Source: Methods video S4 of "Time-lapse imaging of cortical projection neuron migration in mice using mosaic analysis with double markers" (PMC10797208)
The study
A protocol for culturing embryonic mouse brain slices, filming sparsely labelled neurons in them, correcting sample drift and tracking the cells. Labelling uses MADM, a genetic method that marks a few cells of a chosen lineage in green, red or both.

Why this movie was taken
It is an example of a long recording. The tissue is a live 300 µm coronal brain slice at embryonic day 16, MADM on chromosome 5 with Emx1-Cre; no added mutation or treatment is stated. Green is GFP, red is tdTomato, yellow is a cell with both. Single panel, both channels merged. The typical setup is a confocal with a 10x objective, 7 planes 5 µm apart, one time point about every 15 min; whether this file is a projection or drift-corrected is not stated. The printed clock runs from 00:00 to 31:10 h over 130 frames. Scale bar 50 µm. The orientation of the slice is not labelled.

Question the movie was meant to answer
How do the labelled cells and their processes behave over a long culture, and how does the tissue hold up?

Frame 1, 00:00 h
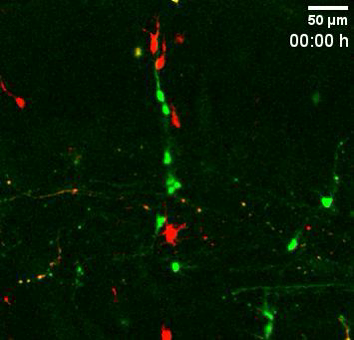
The system is the embryonic day 16 mouse cortex, where projection neurons are still being made and moving to their layers. Radial glia, the progenitors lining the ventricle, divide there and span the wall with long fibres. In earlier work, their newborn neurons pass through a multipolar stage, become bipolar and climb these fibres by extending a leading process and then pulling the nucleus after it. MADM labels rare Emx1-lineage cells: recombination in a dividing progenitor can give one daughter GFP and the other tdTomato, while other outcomes give both. The recording tests whether these cells keep moving, and their processes stay intact, during a day or more in culture.

At the start, GFP and tdTomato cells line up in a radial file nearly 300 µm long, probably related cells sharing a route, though one frame cannot prove a clone. The tdTomato cells at one end are slender, with processes pointing away from the file, so the pia probably lies that way. Farther back, a branched tdTomato cell resembles a multipolar neuron beside compact GFP cells. Thin, beaded processes cross the file, probably axons in the intermediate zone; beading could be normal varicosities or early damage. Most somata look compact and intact, but movement cannot yet be judged.

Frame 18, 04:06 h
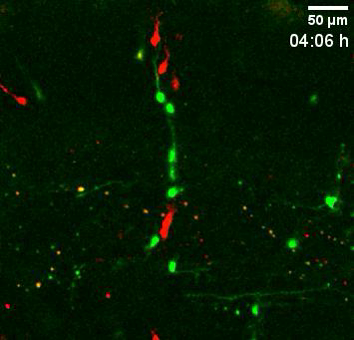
The neurons in this slice are polarising and migrating. The branched tdTomato cell builds a pia-directed process by about 01:27 h while it still carries side processes, sheds those only by about 03:23 h, and its soma then stretches toward the pia. This supports the multipolar reading: it looks like the multipolar-to-bipolar switch, in which other work describes a dominant pia-directed process being stabilised [PMC4231986]. Its signal covers about twice the area of most neighbouring tdTomato somata, however, so two overlapping cells are possible. A thin process briefly seen behind it could be a nascent axon or a passing fibre.

The tdTomato neuron beside the GFP pair climbs about 45 µm, roughly 11 µm/h, passing cells that barely move; its dimming probably means it is leaving the imaged depth. Off the file, a faint GFP neuron advances faster behind its leading process, while the two foremost tdTomato cells hardly advance. The GFP cell beside the polarising neuron instead shifts about 25 µm backward. An inert spot close by moves only about 5 µm, so most of that movement is probably its own.

Deeper, a tangential GFP process extends its tip about 55 µm, probably axon growth. Two beaded processes elsewhere break into isolated spots, suggesting degeneration, perhaps of cut axons, although loss of focus could contribute.

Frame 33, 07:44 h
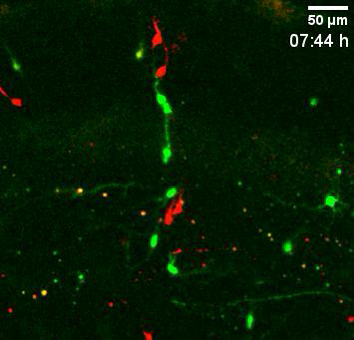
The neurons keep migrating, but only some of them, and in bursts. The dim tdTomato neuron climbs another 45 µm or so, again near 12 µm/h, and passes the second tdTomato neuron, which stays put and even slips back slightly. The off-file GFP neuron jumps nearly 20 µm in the first 45 min, barely moves for the next hour, then advances again. This fits saltatory migration, in which other work shows leading-process extension alternating with translocation of the cell body [PMC7490296].

The polarised tdTomato shape advances about 20 µm, broadens, and by 07:44 h shows two overlapping neurons, each with its own pia-directed process. Their combined area is close to that of the shape at the start and no cell rounds up beforehand, so an overlapping pair is more likely than a fresh division. The early change from branched to polarised therefore cannot be assigned to a single cell. The backward-moving GFP cell beside them has stopped.

Deeper, a thin tdTomato process appears across the file. The GFP axon-like process forks and extends about 30 µm farther until roughly 07:00 h, then its shaft thins and its tip thickens, so its growth is pausing or starting to reverse. In the file, the lower GFP swelling draws up into its neighbour, perhaps by climbing or retraction.

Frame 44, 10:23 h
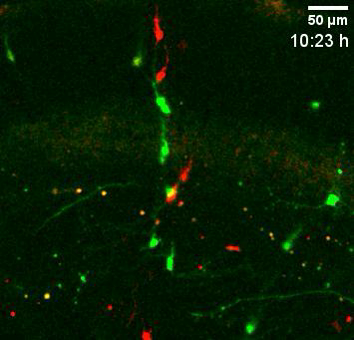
The two tdTomato neurons now separate along the file. The front one first narrows and lengthens its pia-directed process while its soma barely moves. After about 09:11 h the soma advances some 35 µm in just over an hour, sliding off a small fixed spot it had overlapped. This pause and burst fits stepwise nuclear pulling. The second neuron follows more slowly and overlaps the GFP cell, so the mixed signal there is probably superposition, not double labelling.

Deeper GFP cells probably continue to polarise: two now carry clearer pia-directed processes, while another sprouts short side processes. One GFP axon-like process lengthens by roughly 70 µm, consistent with axon growth. The forked one does the opposite: the bulb-like tip of its longer branch withdraws about 60 µm by 09:40 h, so axon growth here is reversible.

Not everything survives. The off-file tdTomato neuron loses its leading process, rounds up and fades between 08:42 and 09:54 h, which suggests death more than focus loss. The tangential tdTomato process shortens from its rear into a compact rod, so retraction or a severed fragment fits better than growth.

A diffuse tangential band with both signals starts to brighten at about 08:00 h, just pia-ward of the beaded fibres, while tissue on either side stays unchanged. Its place would suit the subplate, but its source is unknown.

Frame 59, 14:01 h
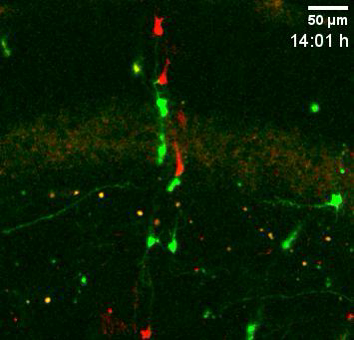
The migrating neurons take turns pausing and advancing, and the pair resolved earlier now pulls apart. The front tdTomato neuron covers about 70 µm: it barely moves between 11:07 and 12:05 h, then runs at roughly 25 µm/h, dimming as it probably leaves the imaged depth. The second stretches forward and moves its soma nearly 30 µm by 12:48 h, then holds it while its leading process lengthens. Alternating process extension and soma advance fits stepwise nuclear pulling. The GFP cell behind emerges without tdTomato, confirming superposition, and elongates pia-ward. Deeper, one GFP neuron climbs about 20 µm, while its neighbour stays put with short side branches.

The foremost tdTomato neuron hardly advances and trades its slender leading process for a blunt tuft, perhaps arborising near its destination, perhaps retracting under stress.

One tangential GFP process lengthens about 40 µm, probably axon growth, while another fades and leaves spots at its tip. The tdTomato rod breaks up and almost vanishes, favouring a degenerating fragment.

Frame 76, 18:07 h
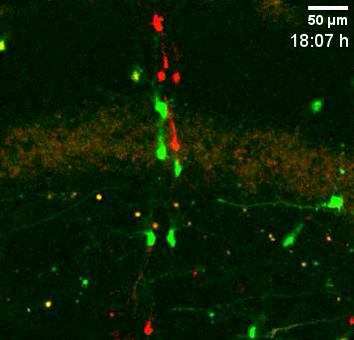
The neurons keep cycling between process extension and soma advance. The second neuron of the separated tdTomato pair first threads a thin leading process past the stationary GFP pair, then moves its soma about 15 µm in the last 45 min. Its GFP follower climbs about 20 µm behind it.

The dimmed front neuron climbs another 50 µm and brightens again, so it has probably moved back toward the imaged depth. Beside it, the long-stalled tdTomato neuron regrows its leading process by roughly 30 µm, and a swelling forms ahead of its rounded soma. This resembles the dilation that precedes nuclear translocation in other work [PMC5532600], though early fragmentation is possible.

Tangential axon-like processes grow in parallel, probably along a shared tract. One from a stationary GFP soma stalls with a splayed tip, then advances nearly 60 µm after 16:40 h, like a growth cone resuming. A double-labelled one enters and extends about 100 µm. An older GFP process fades, through degeneration or focus loss.

The diffuse band across the file keeps brightening in both signals, and its tdTomato-channel signal nearly doubles in these four hours, while the tissue above and below it stays dark. This is a local tissue change, either autofluorescence or labelled neuropil, and the migrating cells cross it without stopping for good.

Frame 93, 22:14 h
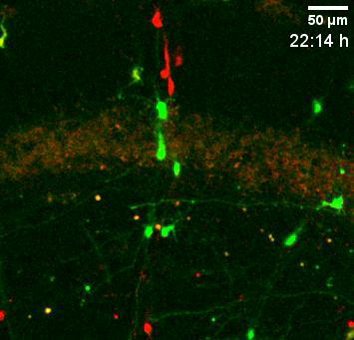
The neurons still migrate more than 20 h into culture, and the second tdTomato neuron now makes the fastest run of its route so far. Its soma creeps about 18 µm until 20:18 h, then accelerates past the upper GFP cell, covering nearly 60 µm in two hours at roughly 30 µm/h. Its GFP follower stays put, so each cell's motility is probably regulated separately along this shared path. The dim tdTomato neuron climbs about 20 µm, mostly before 19:34 h. Its rounded neighbour keeps its thick leading process but barely moves, so the swelling has led neither to fragmentation nor to clear nuclear translocation.

Deeper, the right-hand GFP cell of the pair reorients tangentially and repeatedly extends thin processes, probably still exploring in a multipolar state. Above it, the GFP axon-like process pauses briefly, then advances about 110 µm in spurts, consistent with growth-cone pausing and advance. The double-labelled process also keeps growing: its tip passes a GFP soma and gains about 35 µm by 18:51 h, near 50 µm/h, before reaching the edge of the field. Its shaft then dims over the next hour, so the tip is out of view, and whether the axon persists or only leaves focus cannot be told.

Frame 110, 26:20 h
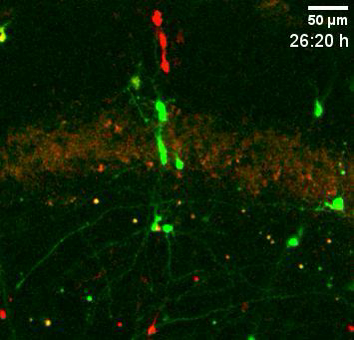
The neurons are still extending axons vigorously after more than 26 h, while soma movement is modest. The tangential GFP axon-like process now turns away from the pia and advances about 175 µm, averaging over 40 µm/h without a long pause. Its growth cone is probably following a deeper tract, although this frame cannot show what guides it.

The trailing tdTomato neuron catches the stalled one by 22:57 h and their signals merge. After about 24:53 h two swellings separate again, one well ahead, so the stalled neuron may have resumed or been overtaken. The dim neuron climbs roughly 25 µm and almost fades out.

In the deeper GFP pair, the left cell climbs slightly. The right one withdraws its upper process, rounds up and sends a thin process about 50 µm away from the pia, perhaps a new axon emerging from its multipolar state. The weak double-labelled cell instead swaps one thin branch for another, suggesting exploration rather than directed migration.

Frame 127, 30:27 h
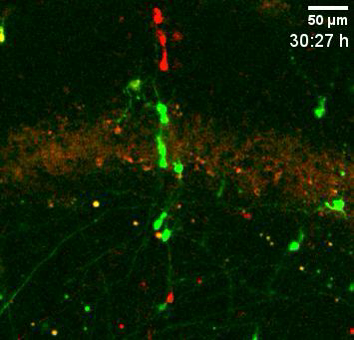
The deeper neurons are still polarising and migrating after 30 h, while the older file is almost immobile. The right-hand cell of the deep GFP pair regrows a pia-directed process by 27:47 h and keeps its opposite one, which strengthens the idea that this is an axon emerging during a multipolar-to-bipolar switch; in other work a ventricle-directed or horizontal process becomes the axon before the cell repolarises toward the pia [PMC4231986]. Its soma has yet to climb; its partner also elongates but advances only slightly.

A deep tdTomato neuron climbs about 40 µm by 28:31 h, then stalls beside that axon-like process and, after 29:29 h, loses its leading process. A faint GFP cell climbs a similar distance more steadily. A small tdTomato cell crosses obliquely and then tangentially, over 60 µm in the last 90 min; its identity is unclear.

The long GFP axon grows out of the field. On the far side of the file, a GFP neuron that carried two slender pia-directed processes at 26:35 h loses both by about 28:00 h, leaving spots and a lobed soma. Bright, cell-sized bodies with both signals now gather along the deep edge of the diffuse band, perhaps dying cells or phagocytes. The file's GFP cells become more constricted, so stress is possible.

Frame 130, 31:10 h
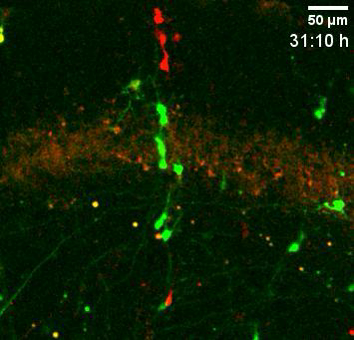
The deeper neurons are still building processes after 31 h, while their somata hold position. The left cell of the deep GFP pair sharpens a faint pia-directed extension into a distinct thin process, about 30 µm beyond its former thick tip, mostly in the last 15 to 30 min. Its partner also keeps a thin process on that side, but neither soma climbs, which fits the extension phase that precedes nuclear pulling. The stalled tdTomato neuron below briefly regrows a slender process and then largely loses it, so its leading-process loss was not final. The faint GFP cell climbs roughly 8 µm, and the small tdTomato cell dims and is displaced away from the pia, probably leaving focus.

The older file barely moves, and its foremost tdTomato cells and the off-file GFP neuron remain lobed, perhaps from stress or arrival. The slice thus still supports exploration and slow migration, but unevenly, and this recording cannot separate normal stopping from culture decline.

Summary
Emx1-lineage neurons in this slice extend a leading process and then pull the soma along it in bursts, and some send out long axons. In the central file, a branched tdTomato shape built a pia-directed process by about 01:27 h and shed its side processes by about 03:23 h. By 07:44 h it proved to be two neurons. The front one ran at 25 to 30 µm/h after 12:05 h. The second reached about 30 µm/h after 20:18 h, crossing stationary GFP neighbours. The GFP cell that shifted backward early became the left member of the later deep pair. The two foremost tdTomato neurons advanced little and lost their slender forms. Axons both grew and withdrew: one forked GFP process retracted about 60 µm by 09:40 h, while from 16:40 h another advanced in spurts and left the field by 30:27 h. One off-file tdTomato neuron rounded up and faded near 09 h, probably dying, and several beaded processes broke up. From about 08 h a diffuse tangential band brightened across the tissue. After 26 h the file nearly stopped, while deeper neurons still built processes.

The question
The movie answers partly. Labelled neurons polarise, migrate stepwise and extend axons over 31 h. The 00:00 and 07:44 h frames show early rearrangement, and 18:07 and 26:20 h show continued soma advance and axon growth. At 31:10 h, deep GFP cells still carry fine processes, so the tissue supports motility throughout. Health is uneven: somata in the old file become lobed or constricted, and a GFP neuron on the far side of the file loses two slender processes by 28:00 h. Early axon beading is not special to this slice: axon tracts also break into beads within about 4 h in shorter recordings of the same protocol, probably because cutting severs them. Stress, normal arrival and loss from the imaged depth cannot be separated without a viability or layer marker. One long recording also cannot show how typical this is.

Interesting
1. A GFP neuron keeps its soma nearly fixed while its axon-like process grows to more than 400 µm and turns away from the pia. Axon growth may be uncoupled from soma migration here. The growth is clear, axonal identity probable. Axon markers and layer staining after imaging would test it.

2. A mottled tangential band about 50 µm deep starts to brighten near 08 h in both signals. Its tdTomato-channel signal rises about twentyfold, steeply until 18 h and more slowly to the end, and bright cell-sized bodies collect along its deep edge. The tissue on either side stays dark, so a display change is ruled out, and no such band is obvious in the shorter recordings. It lies between the upper file and the axon zone, as the subplate would. Autofluorescence from stressed or dying subplate, phagocytes, or labelled neuropil could explain it; the source is uncertain. Unlabelled slices, spectral imaging, and subplate, microglia and cell-death stains would distinguish these.

3. One inert deep spot on one side shifts up to about 70 µm away from the pia and a spot near the file about 20 µm, while spots on the other side move about 10 µm or less. The foremost tdTomato cell meanwhile creeps about 30 µm pia-ward. The slice may be spreading unevenly, so slow apparent movements in either direction are partly tissue movement and deep climbing may be underestimated. The bursts of 20 µm/h or more are too fast to be explained this way. I am moderately sure. Beads or a nuclear dye would allow local correction.

